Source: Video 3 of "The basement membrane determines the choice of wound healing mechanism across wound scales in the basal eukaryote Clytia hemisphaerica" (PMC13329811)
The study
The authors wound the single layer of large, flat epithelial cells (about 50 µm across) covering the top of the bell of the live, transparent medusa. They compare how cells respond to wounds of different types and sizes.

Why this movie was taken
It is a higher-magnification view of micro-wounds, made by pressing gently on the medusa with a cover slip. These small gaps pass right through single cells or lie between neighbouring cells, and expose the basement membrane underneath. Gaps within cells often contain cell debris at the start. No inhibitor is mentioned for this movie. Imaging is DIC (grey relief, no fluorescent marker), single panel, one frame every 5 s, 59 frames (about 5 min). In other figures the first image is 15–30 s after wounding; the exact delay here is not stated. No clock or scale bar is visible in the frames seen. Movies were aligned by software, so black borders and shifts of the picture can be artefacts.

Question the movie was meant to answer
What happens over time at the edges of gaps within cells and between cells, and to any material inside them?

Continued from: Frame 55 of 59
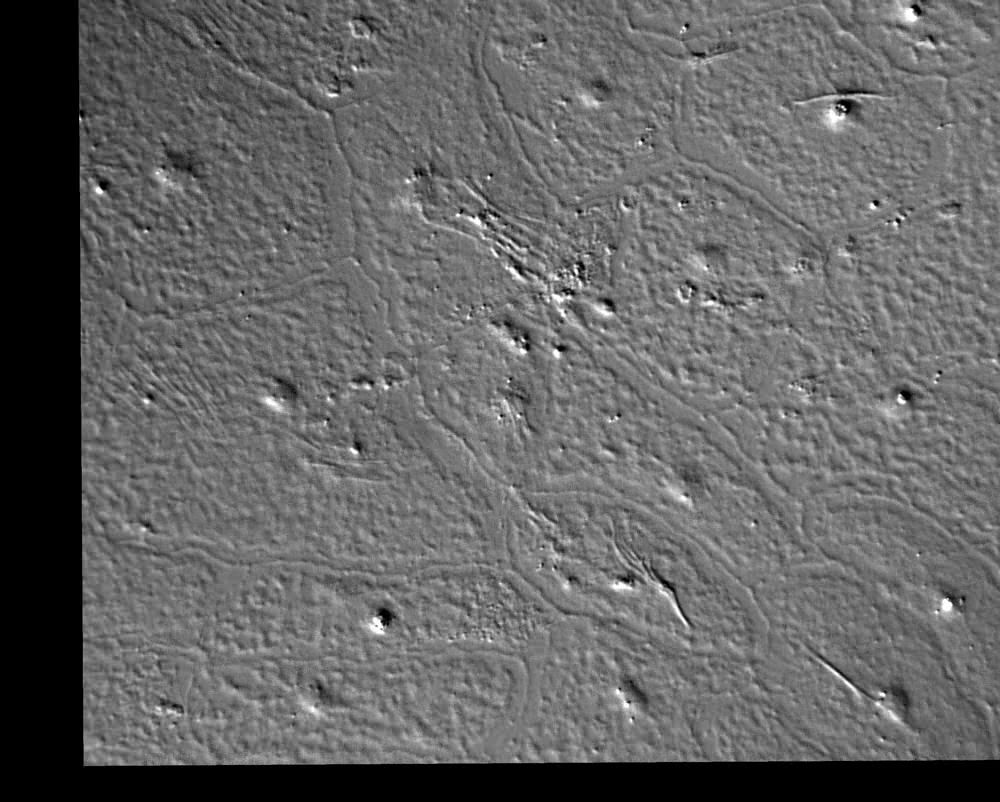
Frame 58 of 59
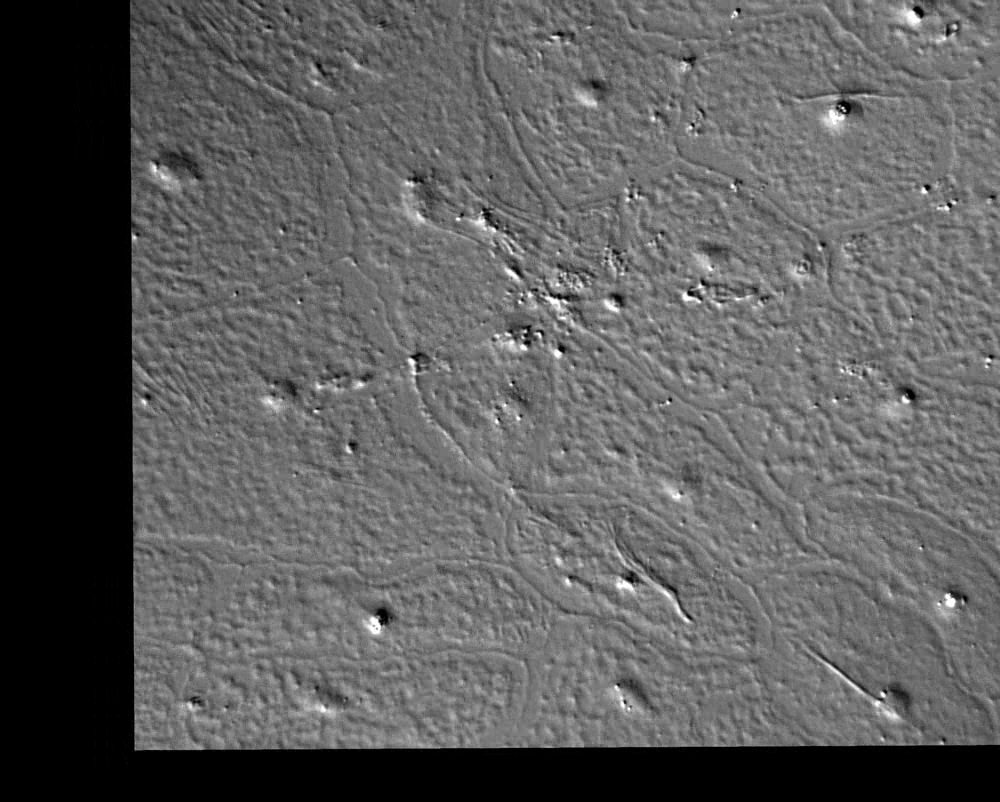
The repaired cells loosen a little more at the central repair while a resealed border elsewhere comes under load. The folds toward the upper left of the central repair break into shorter segments among granules by 15 s, although their far end stays puckered.

In the left torn cell, the granule row draws into a thin line reaching the border strip by 10 s, and the border there sharpens into a bright corner. The line then breaks up into a row of granules, leaving a separate cluster on the border. A brief actomyosin contraction may have pulled on the junction. However, the line runs along the direction in which the animal is sliding under the cover slip, and the slide is fast here, so debris dragged between the two could load the junction just as well. The border stays continuous, so the seal tolerates it.

Right of the central repair, the granule string gathers into an elongated cluster that stays with its cell, while the lower cell's fan loses branches but keeps its main crease. The neighbouring cell's patch of fine granules vanishes within 5 s, making a brief surface wrinkle likelier than organelle gathering.

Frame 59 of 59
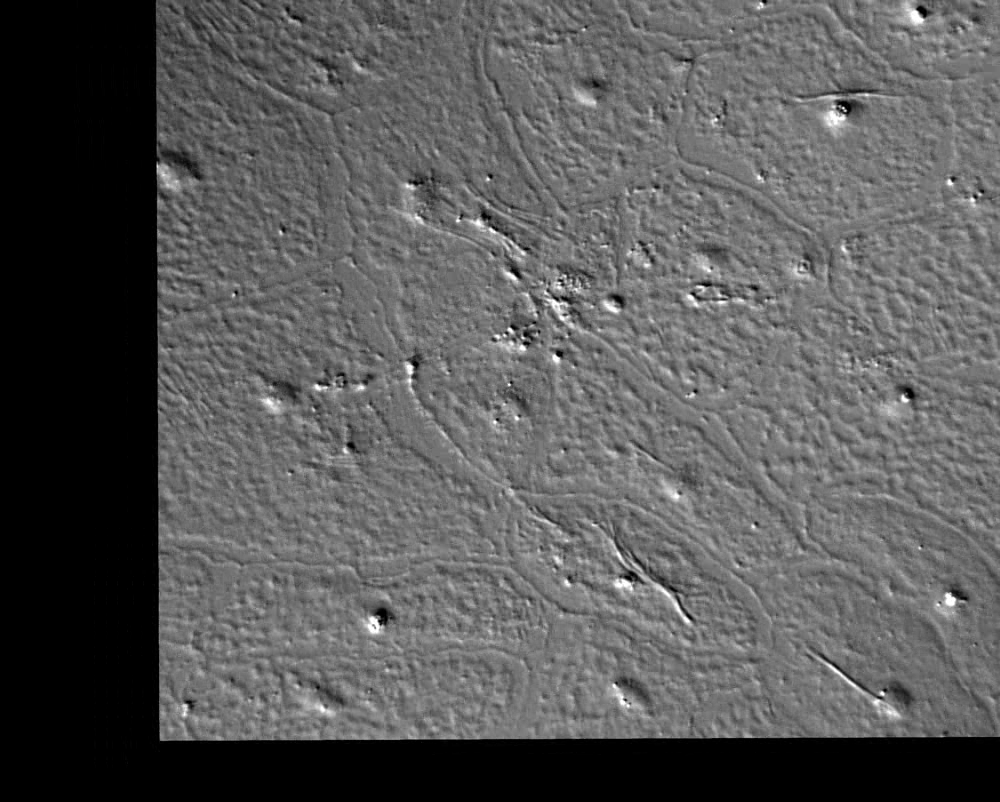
The repaired cells remain covered and only mildly puckered as the movie ends. At the central repair, the folds toward the upper left still run from a pit to the debris cluster, and they look slightly more continuous than 5 s earlier. The lower cell's main crease regains fine branches at its upper end, and a new short crease appears in the cell above it. In the left torn cell, short wrinkles sharpen around a small spot below the granule row, while the bright border corner persists. Cortical actomyosin may drive these small changes but remains unseen, and sliding under the cover slip could also crease the surface.

Loose specks well to the right of the central repair shift with the image edge while the cells stay aligned. When the view was recentred earlier they kept their place among the cells, so they sit on the cover slip, not the optics, and are probably shed wound debris. The elongated cluster nearer the repair, the cluster just below it and the left granule row stay with the tissue, so some material is retained. No bare membrane reopens and resealed borders stay continuous.

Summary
The exumbrellar epithelium repairs a torn sheet without cell division or any visible loss of cells. At 0 s, bare basement membrane lay between neighbours and inside single cells. Neighbours resealed most border gaps within about 30 s, leaving continuous seams by 50 s. The left torn cell covered its own interior hole by about 85-90 s. The lower debris-filled gap had puckered shut by 90 s. The large central wound, which spans more than one cell, was last, covered by about 150 s.

Cells crawled first and contracted as they finished. Thin sheets with sharp rims, lamellipodia by their appearance, advanced steadily across the two-lobed gap (0-75 s), inside the left hole and over the left lobe of the central wound. Folds appeared from about 40 s, converged on closing gaps and were strongest at the central wound at about 105-155 s. They then declined to a weaker, fluctuating level.

Debris had two fates. Some granules stayed with the repairs. Others detached, at the start or after closure, and slid over intact cells, apparently stuck to the cover slip. No sizeable gap clearly reopened.

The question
Edges of both gap types advance as lamellipodia and then draw together. Border gaps collapse into seams (frames 1-11); the left interior hole is covered without a lasting border (frames 11-19); the central wound closes more slowly (frames 19-31). Crawling followed by contraction where lamellipodia meet was described for larger Clytia wounds (PMC5735930). DIC cannot show actin or myosin here, but in the companion movie of blebbistatin-treated animals many similar gaps close without such converging folds, which supports a myosin-driven pull. No discrete cable is resolved, and membrane fusion is not proved.

Debris is crowded together by converging edges, and lamellipodia pass some of it. One clump from the central wound was loose from the start. The lower repair released a group of granules at about 145-155 s and the left torn cell another at about 195-205 s, both after coverage, which fits extrusion by contraction. Material still at the repairs in frame 59 may lie on or inside the cells.

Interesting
First, shed debris from different wounds moves in step because the animal slides beneath the cover slip. I am confident of this, as the pieces share one shift while cells stay aligned. It means that late granule movements are poor evidence of cortical flow. Focal stacks and labelled debris would show its height directly.

Second, weak folds come and go at closed repairs for over two minutes, out of step (frames 32-59). Local actomyosin pulses could cause them, but drag is a rival: one fold formed at a pit as shed granules reached it (frames 37-39), and another vanished after the loose clump slid past (frames 46-50). Live myosin imaging, with unwounded compressed controls, would separate the two.

Third, smooth strips flank many borders. One beside the left torn cell is already present in frame 2, and several look clearer by frames 50-59. They may be organelle-poor margins that overlap or spread; I am unsure that they broaden, because focus differs. Membrane labelling of single cells and electron microscopy would reveal overlap or separation.

